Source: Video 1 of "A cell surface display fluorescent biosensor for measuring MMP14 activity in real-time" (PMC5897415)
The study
The authors build a plasmid-encoded sensor for the membrane protease MMP14 and test it in living cultured cells. The sensor spans the plasma membrane. Its outer part carries a dye-binding antibody domain held blocked by a second domain; the linker between them is an MMP14 target sequence. Cutting the linker is designed to free the dye-binding domain, so that the cell-impermeable dye MG2P can bind and fluoresce far-red. Its inner end carries a blue fluorescent protein (BFP), which marks the sensor whether cut or not.

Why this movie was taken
It belongs to the description of sensor trafficking in human umbilical vein endothelial cells (HUVECs) transfected with the sensor, with MG2P (10 nM) added just before imaging. Spinning-disk confocal. Left: biosensor (BFP), grayscale. Middle: MG2P, grayscale. Right: overlay, biosensor blue, MG2P pink. The printed clock runs 0 to 240 s; 49 frames imply about 5 s per frame, though the methods state 2 s. Scale bar 5 µm. No organelle marker is shown.

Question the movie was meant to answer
Where in the cell are the biosensor and the MG2P signal, and how does each move over a few minutes?

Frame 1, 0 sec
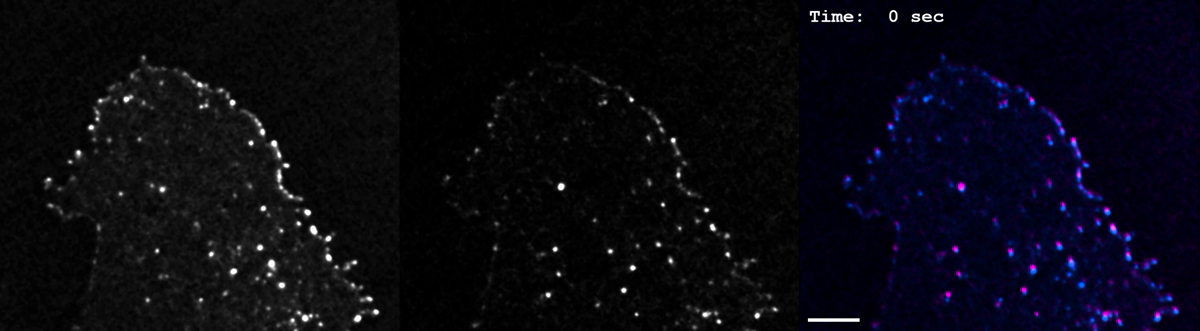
This HUVEC is displaying a membrane-spanning protease sensor, and the movie follows where that sensor travels. MMP14 is itself a membrane-anchored protease, known from cancer cells to be endocytosed and partly recycled to the surface (PMC6599030), so it could meet the sensor on the plasma membrane or inside a vesicle. BFP on the cytoplasmic end reports all sensor, cut or intact. MG2P should light up only where the dye-binding domain has been freed and the dye can reach it. Because MG2P cannot cross membranes, it must bind at the surface or enter with endocytosed fluid or membrane.

At clock 0 the sensor already lies along the cell margin, in a thin, beaded line, and in scattered puncta across the cell body, over a weak diffuse BFP signal. MG2P marks the same margin and many of the same puncta, so some sensor is already able to bind dye. The proportions differ: the largest punctum well inside the margin looks MG2P-dominated although its BFP is also strong, several smaller inner puncta are relatively richer still in MG2P, and several spots at or just behind the edge are mostly BFP, probably holding more uncut sensor. The inner puncta are probably endocytic vesicles, though clusters on the upper or lower membrane could look alike. MG2P sits off BFP by about 0.3 µm in the same direction nearly everywhere, which suggests channel misalignment rather than separate compartments.

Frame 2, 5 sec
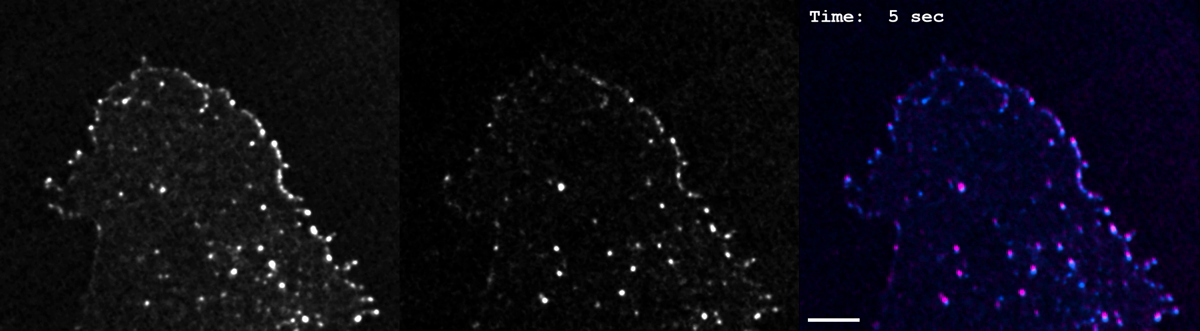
Most of the sensor stays put over these 5 seconds, both along the margin and in the inner puncta, so neither pool is in rapid bulk transit. The MG2P-dominated punctum and most of its neighbours hold their positions, as would docked or tethered vesicles, or clusters anchored in the membrane. One MG2P-rich punctum deeper in the cell body is an exception, shifting by about half a micron. That is roughly 0.1 µm/s, slow for sustained motor transport, and a single step cannot separate transport from confined jiggling.

Just behind the leading margin, sensor now traces a short curved line running inward, where only separate spots were clear before. MG2P follows the same curve, so this membrane carries dye-bound sensor. It is probably a fold or small ruffle of the plasma membrane, though a tubular endosome could look alike. MG2P does not brighten overall, so there is no sign of a burst of new sensor cutting.

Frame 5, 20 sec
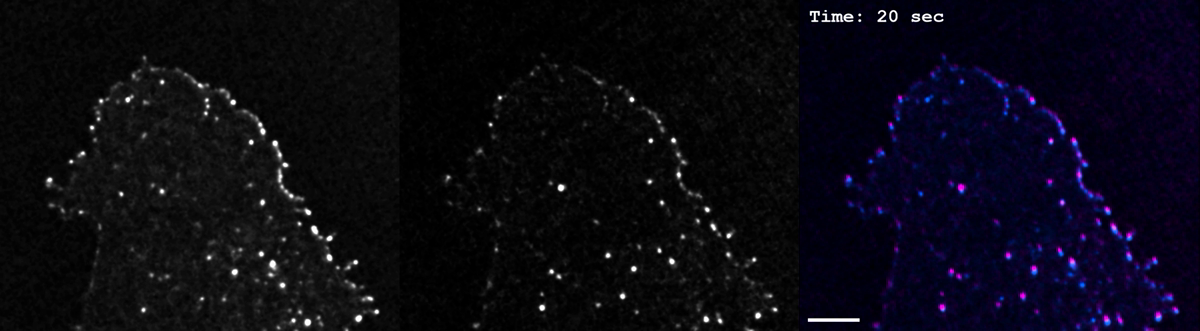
Sensor-carrying vesicles are now travelling through the cell body. A second MG2P-rich punctum, still during the first 5 seconds, moves about 2.3 µm away from the leading margin in one general direction, stopping just short of a neighbouring MG2P punctum. Its BFP signal makes the same journey, so dye-bound sensor and the BFP-tagged tail travel on one carrier. Such a steady, one-way path favours an endocytic vesicle pulled along the cytoskeleton over confined jiggling. The pace averages about 0.15 µm/s, reaching roughly 0.2 µm/s mid-interval, probably slow or interrupted motor-driven transport; no cytoskeletal marker is shown. The two puncta remain distinct, so no fusion is seen.

The punctum that shifted earlier, a few microns deeper, goes on about 0.8 µm further the same way and then stops, so its first step was also part of a short directed run. Most other sensor stays in place, including the MG2P-dominated punctum and the margin, so transport involves few carriers at a time. The inward curve also persists as a beaded BFP line with weak MG2P, still compatible with either a membrane fold or a tubule.

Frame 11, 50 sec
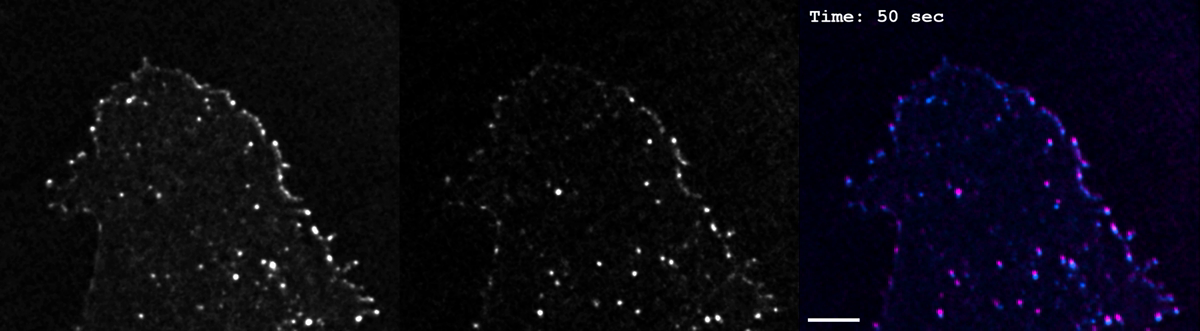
Sensor-carrying vesicles are now each moving in their own way, which points to local tethering and transport rather than cell-wide flow. One MG2P-rich punctum creeps about 1.2 µm deeper into the cell over 30 seconds, only about 0.04 µm/s, probably carried slowly or intermittently. Another, just inside the margin, wanders back and forth without net inward travel. Its BFP-to-MG2P offset changes direction, unlike the constant offset elsewhere, probably because it moves between the two exposures. A third punctum closes on a bright neighbour, from roughly 1.6 to 0.9 µm, but both stay separate, so no fusion is shown.

The MG2P-dominated punctum creeps only about 0.5 µm, and most margin sensor barely moves. Two faint inner puncta fade, which could mean leaving the focal plane, so it need not mean loss of bound dye. The inward curve has come apart: by 39 seconds its innermost bead, mostly BFP, has separated and sits about 1 µm from the other two. A tubule shedding a vesicle would look like this, though a collapsing ruffle that leaves membrane clusters would too. Whatever it was, the piece that detached carries little dye-bound sensor.

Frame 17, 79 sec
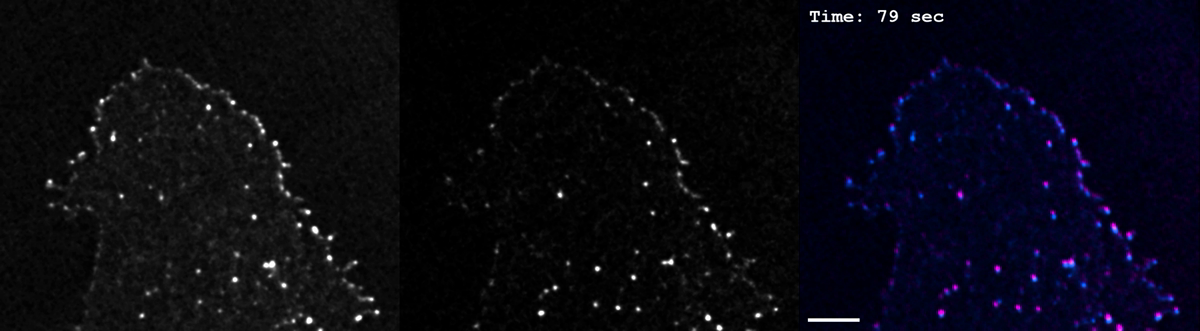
The cell now carries a mostly dye-free load of sensor inward. A BFP-rich punctum just behind the leading margin stays put for about 10 seconds, then leaves and travels about 4 µm into the cell body by 79 seconds. Its average pace of roughly 0.2 µm/s, with a fast step at departure, suggests release from a tether followed by motor-driven transport, probably on microtubules, which carry MMP14 vesicles in cancer cells (PMC9355896). It shows little MG2P, so sensor transport does not depend on bound dye. Membrane just taken up from this margin should bring some MG2P with it, so the load more probably entered before dye was added, or has not yet been exposed to the medium, than left the surface during the movie. Uncut sensor would also stay dark.

The BFP-rich bead shed by the inward curve also starts inward, covering about 1 to 2 µm from 64 seconds, so more than one dye-poor carrier leaves this region. The curve's two remaining beads give way near 70 seconds to one bright punctum in both channels, which then stays fixed, probably local gathering of sensor or a vesicle entering focus. Deeper in the cell, the approaching pair narrows to about 0.6 µm and stays together as two peaks, as docked vesicles might. The wandering punctum hops about 0.8 µm inward near 55 seconds, then nearly stops and regains the usual offset, supporting the motion explanation. The MG2P-dominated punctum remains anchored.

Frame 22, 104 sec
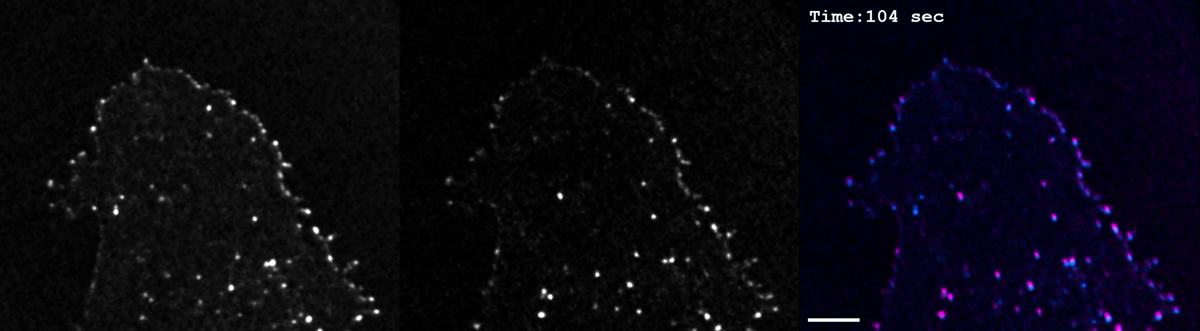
The cell keeps its BFP-rich carrier on a long inward run, then slows it. The carrier covers about 7 µm more, roughly parallel to the cell's side margin, at 0.3 to 0.4 µm/s before dropping to about 0.1 µm/s in the last step. This straight path strengthens the case for motor transport, probably along a microtubule, with the slowdown perhaps a pause or a change of track. A dimmer BFP spot trails the bright one, as would a tubular carrier or two linked vesicles.

The carrier passes within about 0.6 µm of a small, stationary BFP-only punctum without dislodging it or visibly merging. The anchored MG2P-dominated punctum lies more than 4 µm away, so the two never meet. The carrier gains no obvious MG2P, so the run gives no sign of new cutting or of mixing with a dye-bound compartment. The smaller BFP-rich carrier mostly pauses a few microns behind the leading margin.

Deeper in the cell, two MG2P-rich puncta stay within about 0.8 to 0.9 µm of each other as both drift inward, and another creeps inward by under 1 µm. The docked-looking pair persists as two peaks, still without fusion.

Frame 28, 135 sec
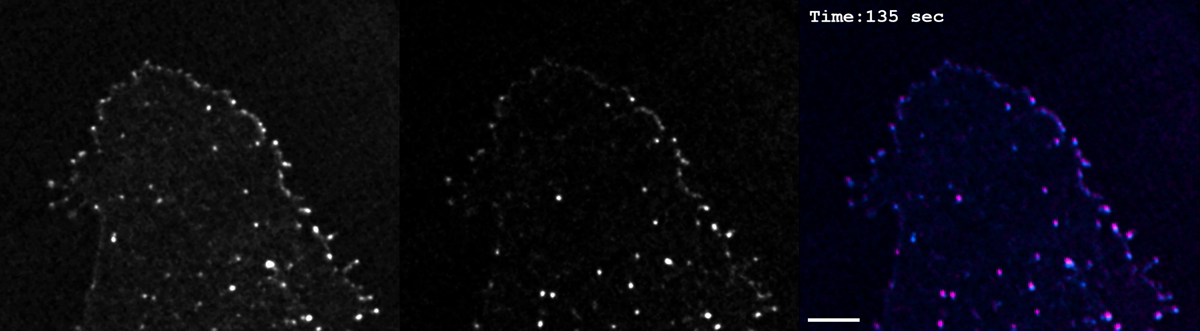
Two docked sensor compartments now come so close that they read as one. The pair that had sat about 0.6 µm apart closes by 110 to 115 seconds into one bright spot with both BFP and MG2P, which stays single, if slightly elongated, through 135 seconds. That persistence after prolonged contact makes endosome fusion plausible and would pool dye-bound sensor. Tight docking below the resolution limit, or overlap in depth, could look the same, as no contents-mixing is measured. Another close MG2P-rich pair remains separate.

The BFP-rich carrier finishes its run. It covers about 2.5 µm more at roughly 0.2 µm/s, then halts by 119 seconds and stays parked near the side margin, its dimmer companion still attached. The motors probably disengaged or the carrier was tethered. It still gains no obvious MG2P. The smaller BFP-rich carrier creeps about 1.5 µm deeper, also without clear MG2P.

Just behind the opposite margin, a dye-bound punctum dims at 104 seconds while shifting toward the edge, then settles about 0.5 µm nearer to it and regains both signals. Its brightening therefore accompanies movement and needs no new cutting. Deeper in the cell, a bright MG2P-rich punctum jumps about 1 µm further inward between 130 and 135 seconds.

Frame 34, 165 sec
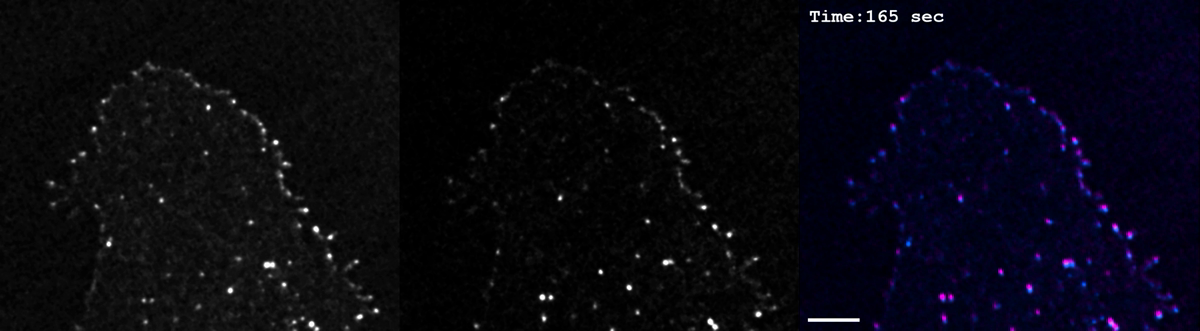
The deep pair of sensor compartments separates again, so any merger did not last. The single spot elongates by 140 to 145 seconds, resolves into two peaks by 150 seconds and remains two-lobed, about 0.5 to 0.6 µm across centres, through 165 seconds. Both halves carry MG2P, but the MG2P-richer half now lies on the side where the poorer one sat before they met, and their BFP, once unequal, is nearly even. The partners may have rolled round each other while docked, or fused briefly, shared membrane and split unevenly; overlap in depth could also contribute. Separation favours docking over lasting fusion, yet the changed balance leaves exchange of sensor open. The other close MG2P-rich pair also stays separate.

The BFP-rich carrier creeps roughly 0.7 µm further along the side margin and still gains no clear MG2P, as a loosely tethered vesicle might. Another dye-bound punctum shifts about 0.5 µm away from the margin near 150 seconds, then mostly pauses, consistent with short, interrupted transport.

Two puncta nearer the margin dim in both channels, one of them before shifting about 0.8 µm closer to the edge. Movement out of focus probably explains this, since lost dye alone would spare BFP. The MG2P-dominated punctum remains anchored.

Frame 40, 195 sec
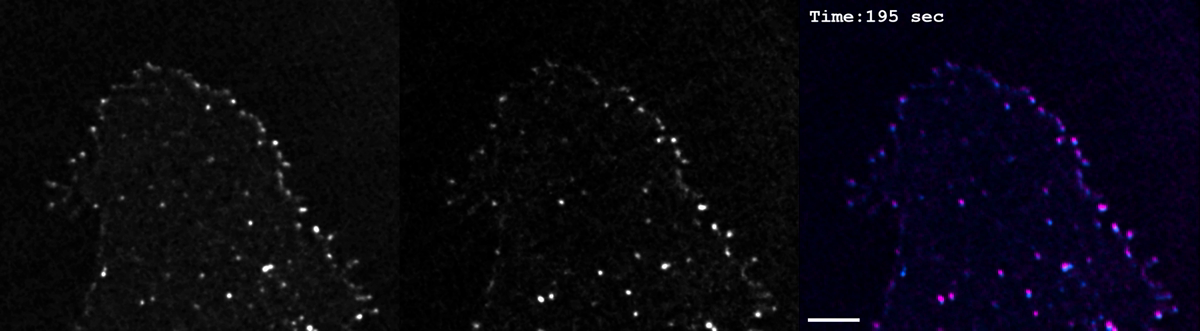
The cell restarts its parked BFP-rich carrier, so the earlier halt was a pause rather than final delivery. The carrier creeps at about 0.06 µm/s until 180 seconds, then moves at about 0.14 µm/s, ending nearly 3 µm further inward along the side margin than at 165 seconds, with its dim companion. Motors probably re-engaged, perhaps after a tether released. It passes about 0.8 µm from a stationary MG2P-rich punctum on the side margin yet gains no clear MG2P, again giving no sign of cargo mixing.

Deeper in the cell, one close MG2P-rich pair separates from about 0.7 to 1.1 µm after 175 seconds, arguing against fusion. The docked-looking pair stays in contact, its two peaks blurring again by 195 seconds. The MG2P-dominated punctum creeps about 0.4 µm, so its anchor has some give.

The punctum just behind the opposite margin that dimmed earlier shifts back by about 0.8 µm and brightens in MG2P without matching BFP. Its MG2P only returns to the level it held at 130 to 150 seconds, so re-entering focus explains the gain, and new dye binding is not required.

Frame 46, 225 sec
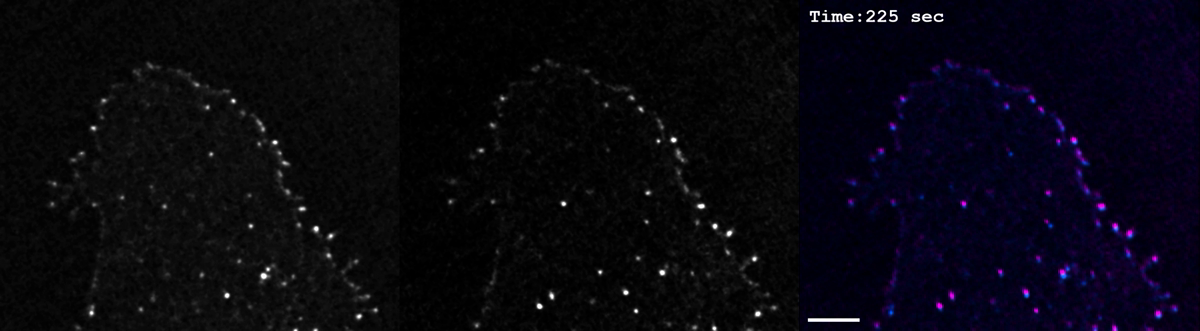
The cell keeps moving its BFP-rich carrier in bursts. The carrier covers about 1.7 µm by 205 seconds, almost stops for roughly 10 seconds, then runs about 2 µm from 215 to 225 seconds, near 0.2 µm/s and still inward along the side margin. This run-pause-run pattern fits intermittent motor engagement or temporary tethering. It remains without clear MG2P.

Deeper in the cell, the loosened MG2P-rich pair widens from about 1.1 to 1.6 µm, so those compartments clearly had not fused. The docked-looking pair also draws apart, to nearly 0.8 µm between BFP peaks, as its larger member moves deeper. MG2P shows the smaller member as a dim second lobe around 210 to 220 seconds that is almost lost by 225, while BFP keeps two peaks; whether that partner lost dye or focus is unclear.

A couple of stationary spots on the side margins become richer in MG2P from about 210 seconds without obvious BFP gain, while most other margin spots do not. Dye binding to freed sensor there is possible, but not proof of fresh cutting. The punctum just behind the opposite margin dims again in MG2P, as expected if its brightness follows small movements in depth.

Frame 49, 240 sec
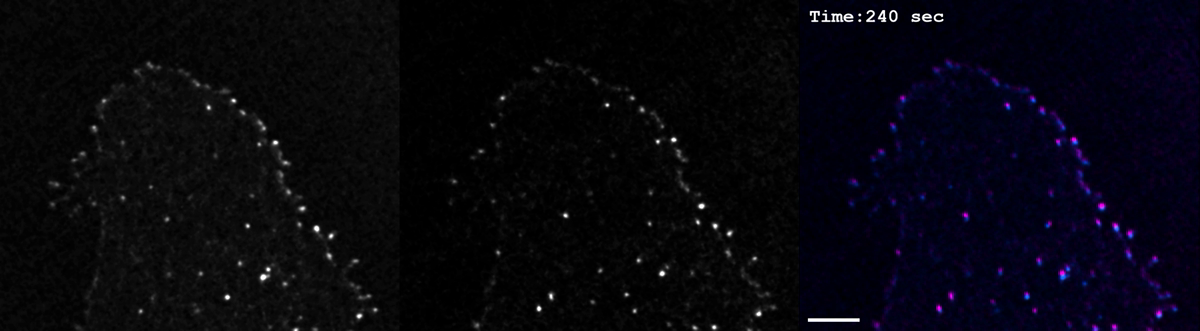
The cell carries its BFP-rich load out of view, still along the side margin and away from the leading edge. The carrier covers about 1.4 µm by 230 seconds, near 0.3 µm/s, which brings it to the border of the imaged area, and is gone by 235; its destination is unseen, but it shows no clear MG2P gain before leaving.

The long-anchored MG2P-dominated punctum now moves about 1.2 µm deeper, mostly in the last 10 seconds, with its BFP following. It had crept inward before, so its slow phase was probably loose, reversible tethering of a vesicle.

The docked-looking pair separates further, to about 0.9 µm between BFP peaks. MG2P is again visible in the smaller partner from 230 seconds, so its earlier near-loss probably reflected focus or weak signal rather than lost dye. The punctum just behind the opposite margin also brightens again in MG2P, a fluctuation that does not establish new cutting.

Over four minutes, most margin sensor stayed local while a few inner carriers moved intermittently, some dye-rich and two nearly dye-free. Where MMP14 cut the sensor remains unresolved.

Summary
This HUVEC carries the sensor in its membranes. BFP marks all sensor, while MG2P marks sensor whose dye-binding domain is free and reachable. At 0 s both signals already line the margin in a beaded pattern and share many inner puncta, so some sensor could bind dye from the start. Most margin sensor then stays local. Inside, a few puncta, probably endocytic vesicles, move one at a time: an MG2P-rich one travels about 2.3 µm between 5 and 20 s, with its BFP following. A BFP-rich carrier with little MG2P leaves the leading margin just after 60 s, runs inward until about 119 s, mostly at 0.2 to 0.4 µm/s, pauses, restarts after 180 s and leaves the imaged field by 235 s. This run-pause-run movement suggests intermittent motor transport. A smaller BFP-rich carrier, shed by 39 s from a short-lived membrane curve behind the same margin, creeps about 4 µm inward by 130 s. A deep pair of compartments reads as one spot from about 110 to 135 s, shows two peaks again by 150 s and is about 0.9 µm apart at the end. A long-anchored, slowly creeping MG2P-dominated punctum moves faster inward by 240 s.

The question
The movie answers this partly. Location is clear at the cell scale: 0 s shows BFP and MG2P along the margin and in scattered puncta, in differing proportions, and 240 s shows much the same distribution. Movement is also visible: margin sensor is mostly stationary, many MG2P-rich puncta are tethered or creep, and the BFP-rich carrier makes a long inward journey (79, 104, 195 and 225 s). Dye-bound sensor usually moves together with its BFP. In the paper's bleaching movie (Video 2), margin sensor bleached in both channels recovers only slightly over minutes, which agrees with a margin pool that exchanges slowly. Organelle identity is not shown, since inner puncta could be endosomes or surface clusters. Nor does the movie show where cutting occurs, because MG2P changes are small and local. The brightest BFP falls by almost half and the brightest MG2P by about a quarter, probably largely from bleaching, which exaggerates MG2P-rich ratios; the brightest puncta also reach the display limit.

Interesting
The long-running carrier stays nearly MG2P-free, even passing within 1 µm of a dye-rich punctum on the side margin. Its home margin carries MG2P, so fresh uptake there should have brought some dye in. It may hold uncut sensor, sensor internalised before dye was added, or sensor in a compartment the dye never reached. The paper's whole-cell movie (Video 3) shows a large central BFP pool with little MG2P, so dye-poor internal sensor is not unusual. I am confident of the motion, but not of the cause. Adding dye earlier, an MMP14 inhibitor and an uncleavable sensor would separate these; nocodazole and Rab markers would test the route.

A deep pair stays in contact for minutes yet separates again after seeming to merge, and the MG2P-richer half ends up on the opposite side. This could be docked vesicles rolling round each other, brief reversible fusion with uneven splitting, or overlap in depth. I favour docking, with low to moderate confidence. Fast three-dimensional imaging with differently labelled cargo would test it.

Sensor puncta persist from 0 to 240 s around a thin lobe beside an indented side edge. Averaging frames shows faint BFP-lined fingers joining the outermost puncta to the cell, so they probably sit at the tips of filopodia or retraction fibres; Video 3 shows sensor along longer, similar fibres at a trailing edge. The fingers are clear but their type is a guess. Actin and paxillin labels would identify them, and bleaching single tips would show whether their sensor exchanges with the cell.

